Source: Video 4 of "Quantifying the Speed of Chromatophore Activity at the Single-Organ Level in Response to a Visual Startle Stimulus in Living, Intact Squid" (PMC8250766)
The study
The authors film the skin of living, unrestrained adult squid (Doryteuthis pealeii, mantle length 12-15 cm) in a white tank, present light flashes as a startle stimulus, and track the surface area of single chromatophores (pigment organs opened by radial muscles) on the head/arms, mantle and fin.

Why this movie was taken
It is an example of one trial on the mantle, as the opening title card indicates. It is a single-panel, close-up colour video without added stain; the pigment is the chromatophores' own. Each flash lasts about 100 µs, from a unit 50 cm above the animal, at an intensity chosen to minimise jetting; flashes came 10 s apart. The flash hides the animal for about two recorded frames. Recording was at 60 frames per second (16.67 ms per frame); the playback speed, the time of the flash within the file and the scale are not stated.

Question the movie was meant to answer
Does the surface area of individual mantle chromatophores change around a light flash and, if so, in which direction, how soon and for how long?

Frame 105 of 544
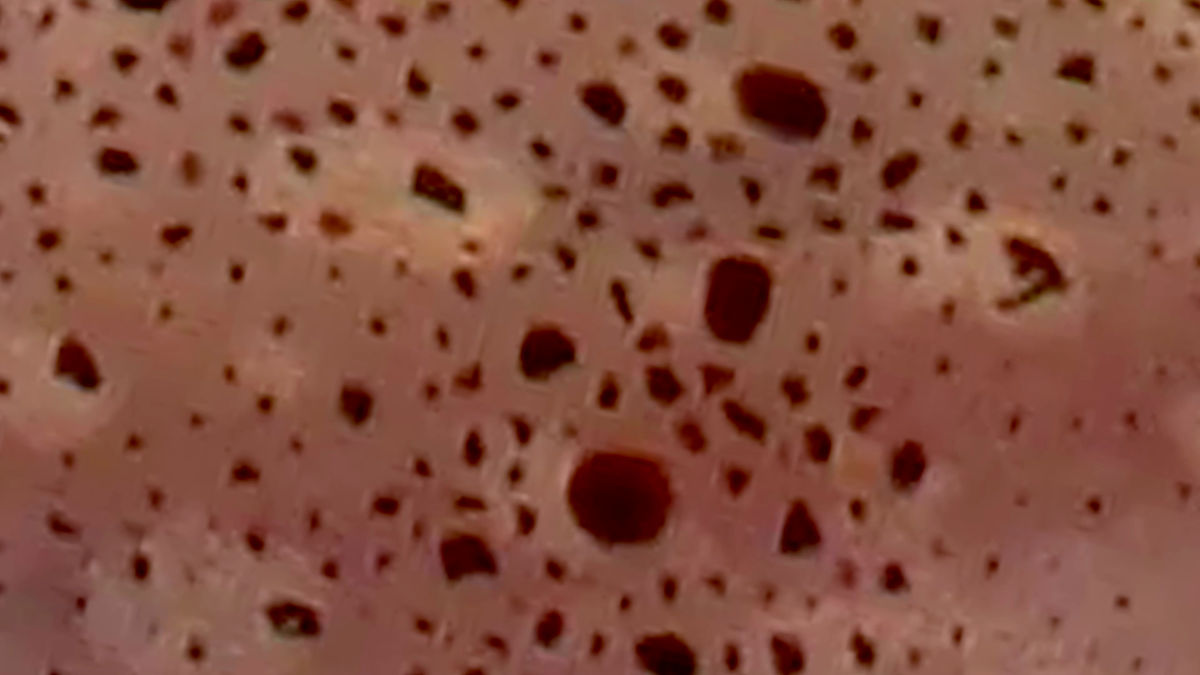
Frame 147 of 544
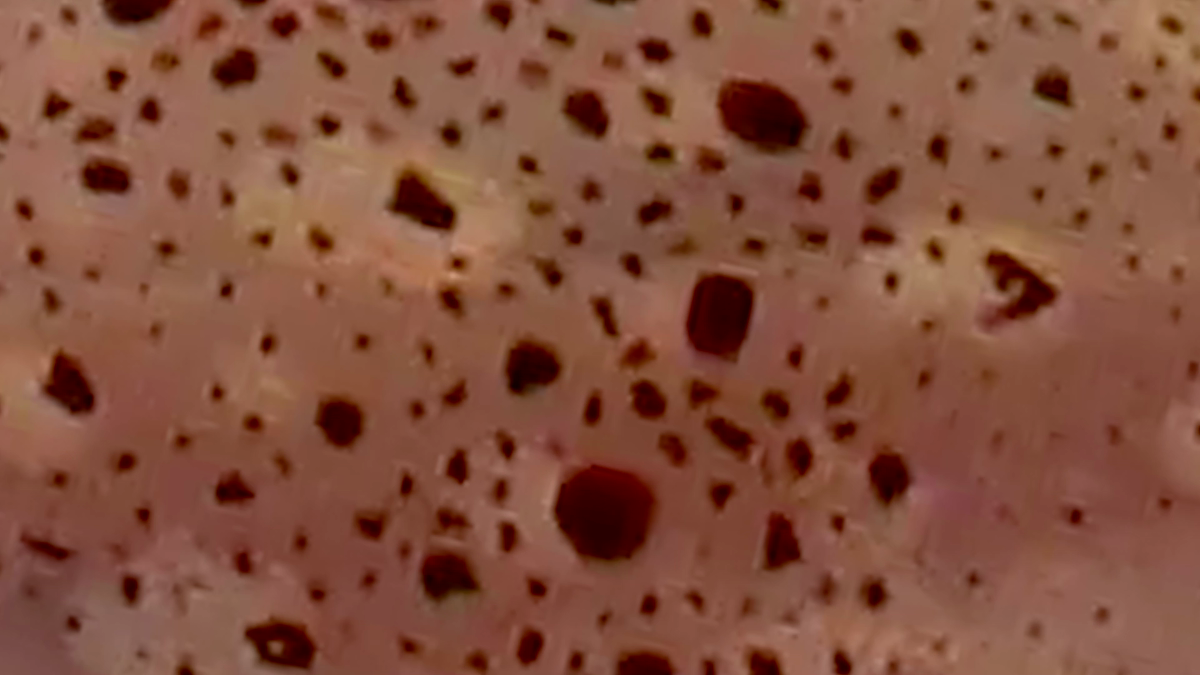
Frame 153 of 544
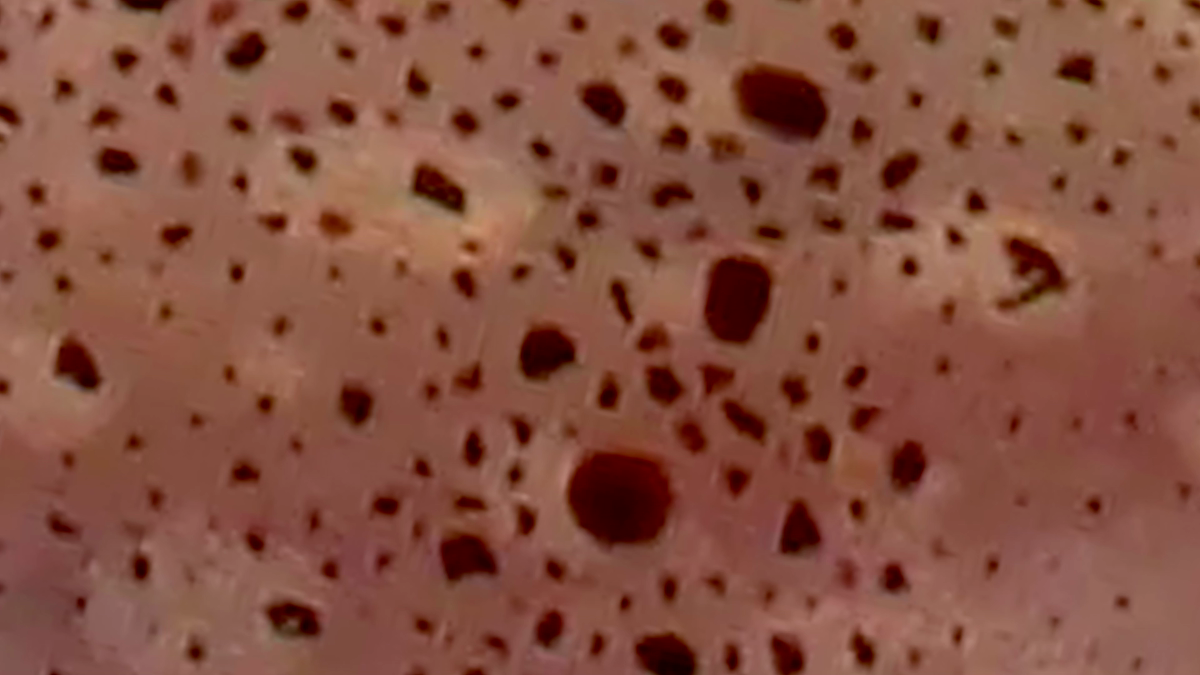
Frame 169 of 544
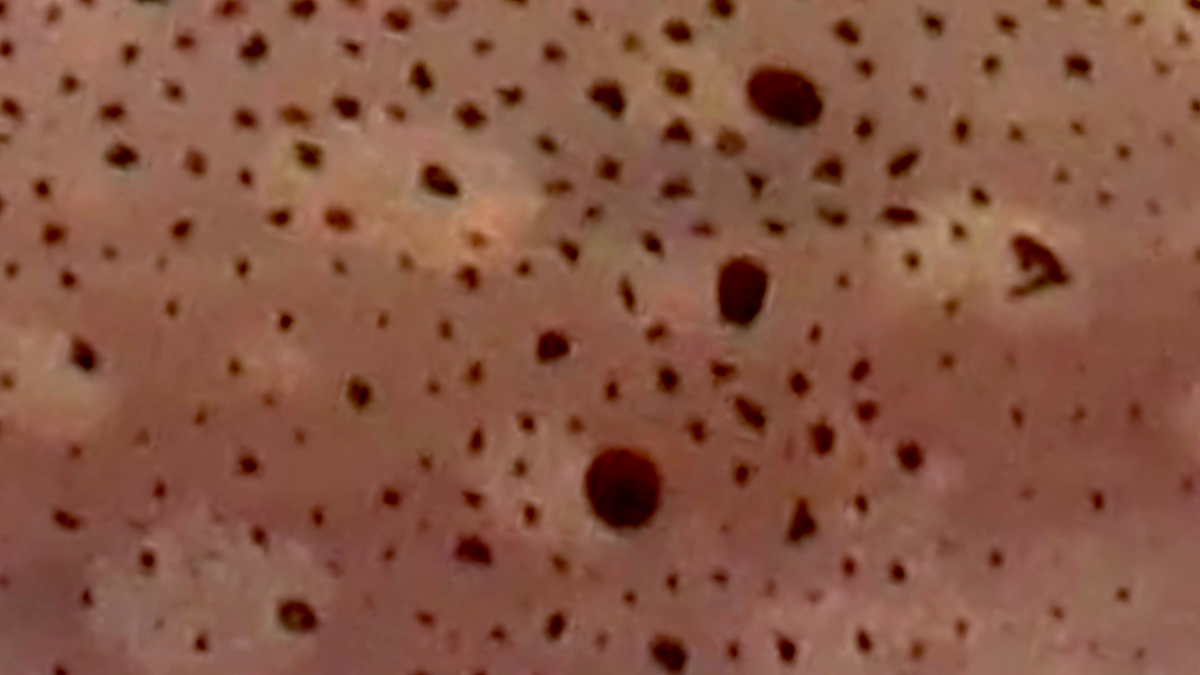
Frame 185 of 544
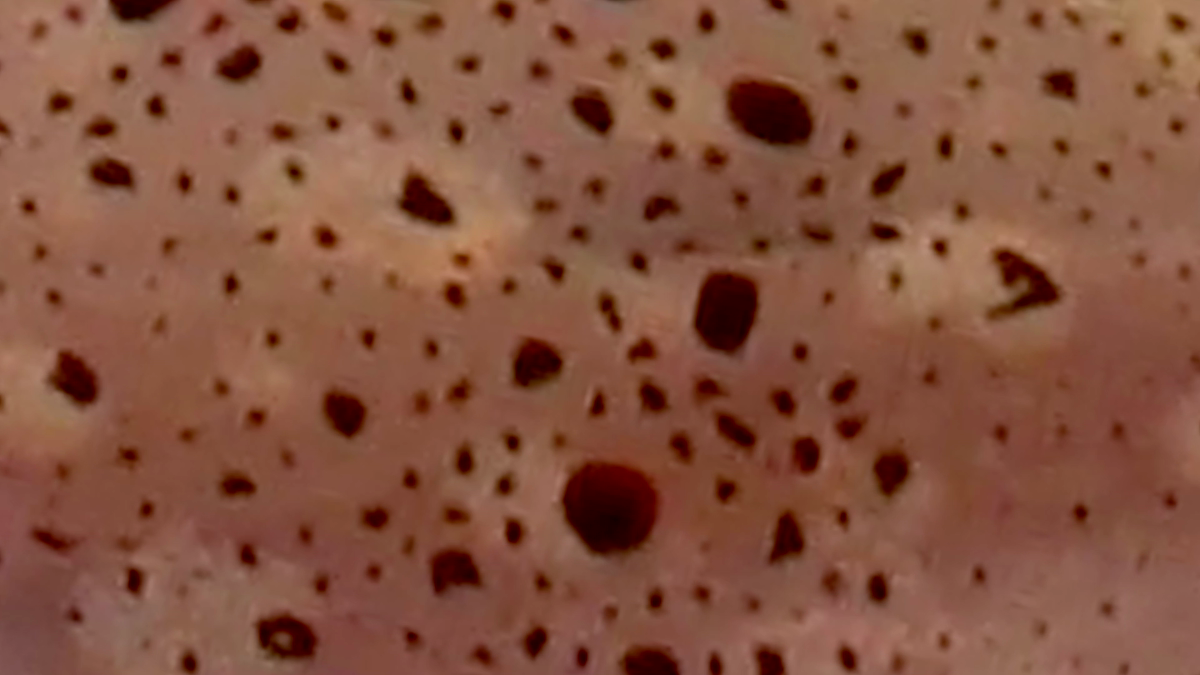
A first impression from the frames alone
Possible three-phase response: two organs open slightly, then retract, then overshoot. By the earlier measurements, in the image where the leading organ already retracts (frame 157, equal to frame 109), these two organs are 13-19% broader than in the first clear image. They then shrink with the rest and finish about 100% and 60% above their starting area. The early gain occurs in the same organs that later overshoot. That could mean some motor units receive excitation before and after a shared inhibition, or that a slow expansion was already under way and the flash only interrupted it. The second reading makes the movie a brief gap cut into a rising drive. The early gain is small and is a single step.

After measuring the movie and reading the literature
A patch of squid skin darkens, then pales
In one squid trial, 8 of 13 measured colour organs at the upper left grow by 9-38% for one image after a flash and then shrink with the rest; skin filmed before a flash in another movie makes patches of similar growth, so this is more easily an ordinary twitch than a new three-phase response.

A squid chromatophore opens when radial muscles pull on a pigment sac and closes when they relax. Here many mantle organs close after a flash. The question was whether two of them open slightly first, and whether that predicts later overshoot.

What is missing comes first. The 544 frames hold one overexposed flash image and eleven skin images, looped identically. There is no baseline before the flash and only one trial, so the cause of any early gain is untestable here.

Within that limit the sequence is visible. The round organ goes to 1.09, 0.46 and 1.64 of its first clear size; the wedge to 1.12, 0.55 and 1.54. Integrated pigment agrees. Against about 8% scatter per step neither gain is convincing alone, and the claimed doubling needs a strict red threshold. Across the field, 15 of 94 organs gain more than 8%; eight lie among 13 organs at upper left, a block chosen after the fact. Clustering is significant and skin stretch is excluded. The named pair are weaker examples just outside that block.

The link to overshoot is poor. Rank correlations lie within what a shared denominator creates (marginally for the largest organs) and are negative or nil against frame 109. Eleven of 19 overshooters had no early gain, and the upper-left block ends at a median of 0.99. One result favours the link: 8 of 15 early gainers overshoot against 11 of 79 others, weakening to p 0.02-0.14 after correction.

Other movies supply what this one lacks. Before its flash, Video_1 shows clustered steps in every window tested, and once a patch as dense as the one here, 8 of 10 neighbours. After the flash no organ shows three phases in Video_1 (0 of 107) or Video_2 (0 of 113), but both are expansion movies. Video_1's time scale is inferred, and clustered measurement error is not excluded.

The source paper plots retraction as class averages without early rise or overshoot. The nearest known result is Suzuki's miniature oscillation: brain-driven expansions under 33 ms followed by slower retractions.

I favour a spontaneous patch twitch that met the shared retraction, then uneven recovery (about 55%, inferred). Measurement error is next (18%), then evoked excitation before loss of drive (12%) and interrupted slow expansion (8%). "Inhibition" should be worded as loss of drive, since nothing here separates them. The deciding test is the full trial footage, with one second before each flash, over many flashes on the same skin.

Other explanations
1. Evoked excitation precedes a shared loss of drive (three-phase), about 12%. Seen for: 8 of 94 organs meet all three phases, and 8 of 15 early gainers overshoot. Against: 0 of 107 and 0 of 113 in Videos 1 and 2, though these are not retraction trials; no rank correlation beyond shared-denominator bias; 11 of 19 overshooters lack the gain; upper-left median final 0.99. If images are 16.67 ms apart, the gain falls around 33-50 ms, at or before the published 67 ms mantle response time. Test needed and not possible: repeated flashes on this skin.

2. A slow expansion already under way, interrupted by the flash, about 8%. For: some final areas exceed the first image. Against: flash-image silhouettes give no sign that early gainers were smaller just before (rho 0.02, p 0.92, 29 organs; weak, because of overexposure); Video_1 pre-flash slope does not predict post-flash maximum (rho -0.10, p 0.30). Test needed and not possible: a pre-flash slope in this movie.

3. Segmentation or compression error after the overexposed frame, about 18%. For: enlarged blocky crop, little detail above about 0.2 cycles per pixel; the two named organs are within 2 step-SDs; block errors can be spatially clustered. Against: gain survives thresholds, channels and integrated pigment; edge sharpness at 105 and 109 is equal (11.89, 11.86).

4. Later onset of retraction at upper left, about 5% alone. Half-fall time correlates with early gain (0.45-0.50) and with y (-0.33 to -0.41), not with x. Partly circular, and delay alone gives no growth.

5. Something else, about 2%.

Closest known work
Nearest: PMC3069962 (opened by passages), Suzuki 2011, Sepioteuthis. Expanded mantle chromatophores show miniature expansions within 33 ms followed by slower retractions, partly synchronised and abolished by denervation. Same: step size order, speed and sequence of rise and fall. Different: no flash, another squid. Left as new: only that one such patchy step is seen immediately before a flash-associated retraction, in one trial.

PMC8250766 (source, opened): flash-evoked retraction; no early gain or overshoot described.

PMC10322717 (opened by passages), cuttlefish blanching to a threat: fast shared paling by muscle relaxation, slower return, occasionally to another pattern. Different: looming stimulus, seconds, no early gain.

PMC13345625 (opened by passages): local multi-organ motor units inferred from spontaneous motion; fits a patchy twitch, no flash.

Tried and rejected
- Red-channel areas of the largest organs: unreliable, because their red translucency interacts with contrast (x737 y300: 1.25 in red 0.5, 0.93 in green).
- Skin stretch: local scale change 0.3% or less at the step.
- Blur of the first clear image: edge gradients equal.
- Flash silhouettes as baseline: do not predict early gain (rho 0.02); their residual does correlate with final area (rho 0.40-0.47, p 0.01-0.04), uninterpreted, because area at 105 enters both.
- Five loops as repeats: identical.
- Dip-then-expand cluster at left in Video_1 (median 0.85 near frame 169): several traces already falling by frame 158 and similar swings earlier; not claimed as flash-evoked.
- Upper-left block as an independent test: it was chosen after seeing the data, so its 8 of 13 is descriptive only.

